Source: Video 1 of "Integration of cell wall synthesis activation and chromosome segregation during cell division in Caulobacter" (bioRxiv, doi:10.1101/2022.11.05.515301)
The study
The authors examine how cell division is regulated in the bacterium Caulobacter crescentus. They change the level of FzlA, a protein that binds the division protein FtsZ, and use live imaging to measure growth, division and survival of single cells.

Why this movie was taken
It is the reference example for the timelapse experiments, from a wild-type strain carrying an empty vector (the control for FzlA overproduction; in the text, strain EG1644). In these experiments newborn swarmer cells were isolated by density centrifugation and imaged on an agarose pad, with 0.3% xylose from 1 h before and throughout. Single-panel phase contrast: cells look dark on a grey background; there is no fluorescent marker. One image every 5 min for 4 h (49 frames). No clock or scale bar is visible in the frames checked; the pixel size is not given. Frame times count from the start of imaging; the delay after cell isolation is not stated.

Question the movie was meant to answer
How do the length, width and outline of a control cell change over 4 h, when do any changes occur, and what becomes of the cell and any descendants?

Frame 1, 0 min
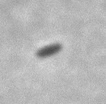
This Caulobacter crescentus cell is at the short, unconstricted stage expected of a newborn swarmer: a single plump rod roughly two and a half times as long as wide, with no waist. Its evenly dark body in phase contrast indicates an intact, dense cytoplasm. Any curvature is too slight to call, and a flagellum, pili or stalk would be too thin to see here, so its swarmer identity rests on the density isolation.

In earlier work, swarmers hold off DNA replication through CtrA, then differentiate into stalked cells and begin replicating. As the chromosome segregates, the MipZ gradient confines FtsZ to near midcell, where the ring recruits the machinery that builds and remodels peptidoglycan. The wall first lengthens by dispersed and zonal growth, then turns inward, usually producing a longer stalked daughter and a shorter swarmer daughter. FzlA binds FtsZ filaments and helps link them to activation of the septal wall enzymes FtsW and FtsI.

This empty-vector cell carries no extra FzlA, so xylose should leave its division timing normal. It sets the baseline for elongation, width, onset of constriction and survival. A single frame cannot show growth, and the unknown delay after isolation means 0 min is not exactly birth.

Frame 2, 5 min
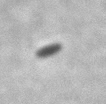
The cell did not visibly change over these 5 min: it keeps the same length and width within the blur of its edges, has no waist, and its body stays evenly dark, so the envelope is still intact and the cytoplasm still dense.

That does not mean growth has stopped. Caulobacter cells in other work elongate roughly exponentially, and if this one doubles its length over about 1.5 to 2 h, it would add only 3 to 4% in one interval, too little to separate from the soft outline here. New wall is therefore probably being inserted along the sidewalls already, without measurable lengthening yet. The smooth flanks give no sign of inward wall synthesis at midcell, as expected this early, although phase contrast cannot show whether FtsZ is still polar or has begun to move. The cell also holds its position and angle, which fits confinement by the agarose and says nothing about whether its flagellum is active.

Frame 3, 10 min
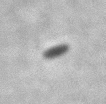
The cell is still in its unconstricted early stage, with no measurable change in length, width or outline since 5 min. Its flanks remain smooth and its body evenly dark, so there is no sign of inward wall synthesis at midcell or of envelope damage. The cell has not swum or crawled: the faint texture of the surrounding pad shifts with it by about the same amount, so the field drifted.

At the doubling time assumed earlier, growth since 0 min would total only about 6 to 8%, still close to what these soft edges can hide. Slow sidewall insertion therefore remains likely but unproven, and a short lag while the cell adjusts to the pad after isolation is also possible. The swarmer-to-stalked transition may be approaching, but phase contrast cannot show CtrA loss, replication start or FtsZ relocation.

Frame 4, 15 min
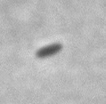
The cell is still an unconstricted, intact rod. It may look a few percent longer than at 10 min, about what one interval of normal elongation would add, but that is also within the uncertainty of its soft ends, so growth is not yet established. Its width has not measurably changed, which fits new wall being inserted along the sidewalls so that the rod lengthens without fattening, if it is growing at all. The flanks run smoothly past midcell, so any FtsZ ring that may be forming there has not yet driven visible inward wall synthesis.

At the assumed doubling time, the total gain since 0 min should be about 9 to 12%, so a steady trend over the next few frames would separate growth from a lag after isolation. The cell's displacement is again shared by the pad texture, so it is drift and not motility.

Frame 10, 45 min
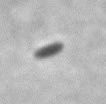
The cell is now clearly growing: it lengthens gradually, by about an eighth over these 30 min, with no abrupt step. It also appears to fatten slightly, by about 8%. New wall is therefore going mainly into length, with a small contribution to girth. Both ends move outward, which fits insertion along the sidewalls between largely inert poles, as described in other Caulobacter work, although the outline alone cannot place the insertion sites. The widening could be regained volume after isolation or real growth in diameter; it is under one pixel, so a change in focus cannot be excluded.

This lengthening is slower than the 1.5 to 2 h doubling assumed earlier, which predicts about 19 to 26% in 30 min, so that estimate looks too fast for this stage. In other work, swarmers slow their growth during G1, before replication starts, and synchronisation itself arrests growth by cold and starvation [PMC11474046]; either could apply here.

The flanks still pass smoothly through midcell and the body stays dark and intact. The cell may be passing through the swarmer-to-stalked transition, with FtsZ perhaps assembling near midcell, but elongation still dominates and no inward wall growth is visible.

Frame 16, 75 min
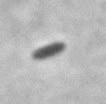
The cell is still putting most of its new wall into length. It gains about a seventh over these 30 min, spread across the interval, while its apparent width creeps up by a further few percent. Since 0 min the rod has become roughly 15% wider and a third longer, so its volume has grown faster than its length shows. Both ends move apart by similar amounts, so neither pole is obviously the only growth site. This pattern fits insertion along the sidewalls, a midcell growth zone, or both, because lengthening at any of these sites pushes the poles apart.

The gain is similar to, or slightly above, that of the previous half hour, as expected if growth scales with cell size. It implies a length doubling time of about 2.5 h, with no sign of arrest.

In other work, swarmers have usually become stalked and started replicating by about this age, with FtsZ gathering near midcell. Here the flanks still show no waist, so any FtsZ ring has probably not yet driven detectable inward synthesis, although a shallow constriction could hide in the soft edge. The evenly dark body shows no sign of lysis.

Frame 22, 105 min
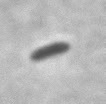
The cell is elongating faster than before: it gains roughly a fifth in length over these 30 min, in small steps spread across the interval, and its width now changes little. This corresponds to a length doubling time of about 1.8 h. Exponential growth at a constant rate would not raise the half-hour gain from a seventh to a fifth, so the rate itself has risen. In other work, swarmers grow slowly in G1 and speed up once replication begins [PMC11474046], which fits, although recovery from isolation or adjustment to the pad could do the same.

In other work, FtsZ directs a band of elongation near midcell before constriction [PMC8429850], which could contribute here, but this outline cannot separate it from dispersed insertion.

Between 95 and 105 min the rod starts to bow, with one flank flatter or faintly concave. This may be the curvature that crescentin imposes along one side. It appears too quickly for added length alone to reveal it, so the cell may be rolling about its long axis and turning its curved side into view, or its curvature may really be increasing. Midcell is not yet narrower than the flanking regions, so a waist is not established. The body remains dark and intact.

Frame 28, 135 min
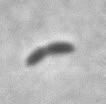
The cell has switched on inward wall growth near midcell and is now a predivisional cell. The convex flank starts to dip at about 125 min, the notch is clear by 130 min, and by 135 min a narrow, paler neck joins two lobes. Less cytoplasm in the light path would explain the paling. FtsZ is presumably directing septal synthesis through FtsW and FtsI, with FzlA at its normal level, though neither is visible here.

Elongation continues alongside constriction and is the fastest so far: the cell gains a little over a quarter in length, a doubling time of about 1.4 h. Turning synthesis inward therefore does not cost it growth in length, and the divisome may be adding to elongation at midcell. The neck sits slightly off centre, leaving one lobe longer. In other work the longer half becomes the stalked daughter, but no stalk is resolved.

The bow deepens steeply up to about 120 min, before the waist is clear, so it is curvature of the body and not a hinge at the neck. That fits crescentin along the flatter flank, with axial rolling a possible reason for its sudden appearance; some of the later bend may be hinging at the neck. The lobes are still joined, and phase contrast cannot tell whether their cytoplasms have separated.

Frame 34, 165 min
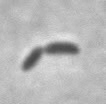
The cell has nearly finished dividing: its neck narrows quickly between 135 and 145 min, and by about 150 min only a faint grey bridge joins two tapered lobes. Inward wall synthesis therefore took roughly 20 to 25 min from the first notch. The septal enzymes have probably built most of the new poles, leaving hydrolases to split the last shared wall and the outer membrane to close. In other work, Caulobacter cytoplasms separate before the daughters part, so these may already be independent. Phase contrast cannot prove that, and the link changes little from 150 to 165 min.

Both lobes keep elongating, by about a fifth to a quarter with no clear change in width, so growth continues on both sides of the division site. The angle between them sharpens as they lengthen, as if the thin junction were a flexible hinge, perhaps pushed by growth against the pad. The longer lobe, the probable stalked daughter, keeps one flatter flank. Both remain dark and intact, with no sign of lysis at the junction.

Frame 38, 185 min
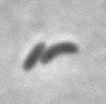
The cell completes division: between 170 and 175 min the two new poles fall out of line, and by 180 min the longer daughter's new pole lies beside its sister's flank. An end-to-end wall bridge would not allow this, so hydrolases have presumably split the last shared peptidoglycan and the outer membrane has closed. The daughters still touch, so a thin tether or surface adhesion cannot be excluded. Separation comes about 45 to 50 min after the first notch, with much of that time spent on the thin link.

Neither daughter pauses after division, but they do not grow equally: the longer gains about a sixth in length and the shorter only about a tenth, without clear widening. Slower growth in the shorter daughter fits the slowdown that swarmers show in G1 in other work [PMC11474046], though measurement error is a few percent. Their outer poles barely spread, and the new poles slide past each other instead, probably because growth pushes against the pad's resistance; flagellar motion is not needed to explain it.

The longer daughter's flatter flank becomes clearly concave, as expected if crescentin curvature lies there, but axial rolling or bending against its sister could also contribute. Both bodies remain dark and intact.

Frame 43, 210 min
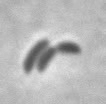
The longer daughter has started dividing again while its sister only elongates. Its convex flank dips faintly at about 195 min, is clearly notched by 200 min, and a narrow, paler neck joins two lobes by 210 min, the one ending in the new pole being slightly the longer. FtsZ-directed septal synthesis has therefore resumed only about 20 min after visible separation, whereas the founder took about 125 min from the start of imaging. In other work, stalked daughters restart replication with little or no G1 delay, which supports the stalked identity inferred from size. If the cytoplasms separated near 150 min, its new cycle had a hidden head start. The lobe lengths are less expected, because the old-pole, stalked half is usually the longer by about a fifth [PMC11134071].

The shorter daughter lengthens by about a fifth and the dividing one by about a quarter, without clear widening, so the shorter has picked up speed. It shows no waist, as expected for a swarmer still maturing, but bows slightly; crescentin or contact could explain this.

The longer daughter's new pole slides far along its sister, making a remaining wall link between the new poles very unlikely. Both stay dark and intact.

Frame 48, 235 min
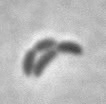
The shorter daughter now divides too. Its convex flank dips faintly at about 220 min, is clearly notched by 225 min, and by 235 min a narrow, paler neck joins two lobes, about 25 min behind its sister at each stage. That lag fits a swarmer phase before replication, supporting the identities inferred from size, although a smaller birth length could also contribute.

It began constricting about 45 to 50 min after visible separation, or 70 min if cytoplasms parted near 150 min, against about 125 min of imaging for the founder. At 150 min it was about as long as the founder at 0 min, so the founder's longer wait came from growing more slowly. Isolation or adjustment to the pad probably added to the normal swarmer slowdown, but the founder's true age is unknown.

The shorter daughter lengthens by roughly a quarter and bends sharply at its neck, which seems to act as a hinge. Its sister's neck stays a faint link while both of that sister's lobes gain roughly an eighth to a sixth; separation is not established. Its new-pole lobe remains the longer, whereas the stalked, old-pole half is usually longer, so a shifted division site is likely unless tilt misleads. No cell shows lysis.

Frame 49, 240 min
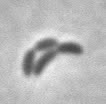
Both daughters are still dividing as the movie ends. The shorter daughter is further through constriction: its neck is thinner and paler than at 235 min, about 20 min after its first faint dip, so septal synthesis is probably proceeding about as fast as in the founder. Its old and new halves may lengthen by a few percent, near the limit of the blur, and the half next to its sister's junction shifts slightly toward that junction.

The longer daughter's halves still meet at a grey junction. Because their ends touch or overlap, the image cannot tell a remaining wall link from separated poles in contact, so a second completed division is not shown.

Over 4 h, the founder lengthened at an increasing rate, widened modestly early on, curved, constricted from about 125 min and visibly separated by about 180 min. Its two daughters have become four lobes, all dark and intact. This baseline cell therefore grew and divided without visible lysis, filamentation or arrest. Two daughters of an FzlA-overproducing cell in the same study stay the same size for about two hours after dividing, which shows how an arrest would look here.

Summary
A Caulobacter cell first adds wall along its length. In other work, once its chromosome segregates, FtsZ gathers near midcell and turns synthesis inward through FtsW and FtsI, with FzlA helping to activate them. Only the resulting shape is visible here.

The founder, a swarmer by its isolation, lengthened slowly at first, widened modestly, and was about 1.6 times its starting length by 105 min, when it began to bow. Constriction appeared at about 125 min and was plain by 135 min. From about 150 min only a thin link remained, and by 175 to 180 min the new poles had slid out of line, showing separation. Elongation continued throughout and was faster during early constriction than before it.

The longer daughter, probably stalked, began constricting at about 195 min. The shorter, probably swarmer, grew more slowly just after separation and followed at about 220 min. At 240 min the pair forms four intact lobes, but neither second division is shown to be complete. FzlA was not manipulated, so the movie sets a baseline and does not test its role.

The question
The movie answers this clearly for one founder and partly for its descendants. Length rises gradually from 0 to 105 min and has just over doubled by 135 min. Apparent width rises by about 15 to 20% over the first 90 min or so, then holds steady outside the waist. The outline changes from a nearly straight rod (0, 15 min) to a slight bow (105 min), a necked predivisional cell (125 to 135 min) and two separated daughters (175 to 185 min). Both daughters survive, keep growing and constrict again (195 to 240 min), without visible lysis, filamentation or arrest. The frames do not settle whether the second divisions finish, when cytoplasms separate, exact widths or true age at 0 min. One lineage cannot show how variable control cells are.

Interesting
1. The founder's growth sped up, from a length doubling time near 3 h early on to about 1.8 h at 75 to 105 min and 1.4 h at 105 to 135 min, and it fattened slightly while slow. Swarmers grow slowly in G1 [PMC11474046], and recovery from isolation could add to this. I am fairly sure of the acceleration, less so of the widening, because a focus change could mimic part of it, although the shorter daughter was wider than the founder at the same length. Tracking swarmers born on the pad, without centrifugation and with a replication marker, would separate these.

2. The founder kept a thin link for about 25 min (150 to 175 min), roughly as long as constriction took. Final wall splitting or outer-membrane closure may be the slow step, or separated poles may simply have stayed in contact. My confidence is moderate. Photobleaching a cytoplasmic fluorescent protein, together with membrane and wall labels, would time each step.

3. The longer daughter's new-pole lobe is longer than its old-pole lobe from the time its neck is clear (about 210 min) to the end, opposite to the usual asymmetry, in which the stalked half is about 1.2 times the longer [PMC11134071]. The division site may be shifted, or contact, tilt or focus may mislead. My confidence is moderate to low. Focal stacks with FtsZ, MipZ and stalk-pole markers across many cells would test this.

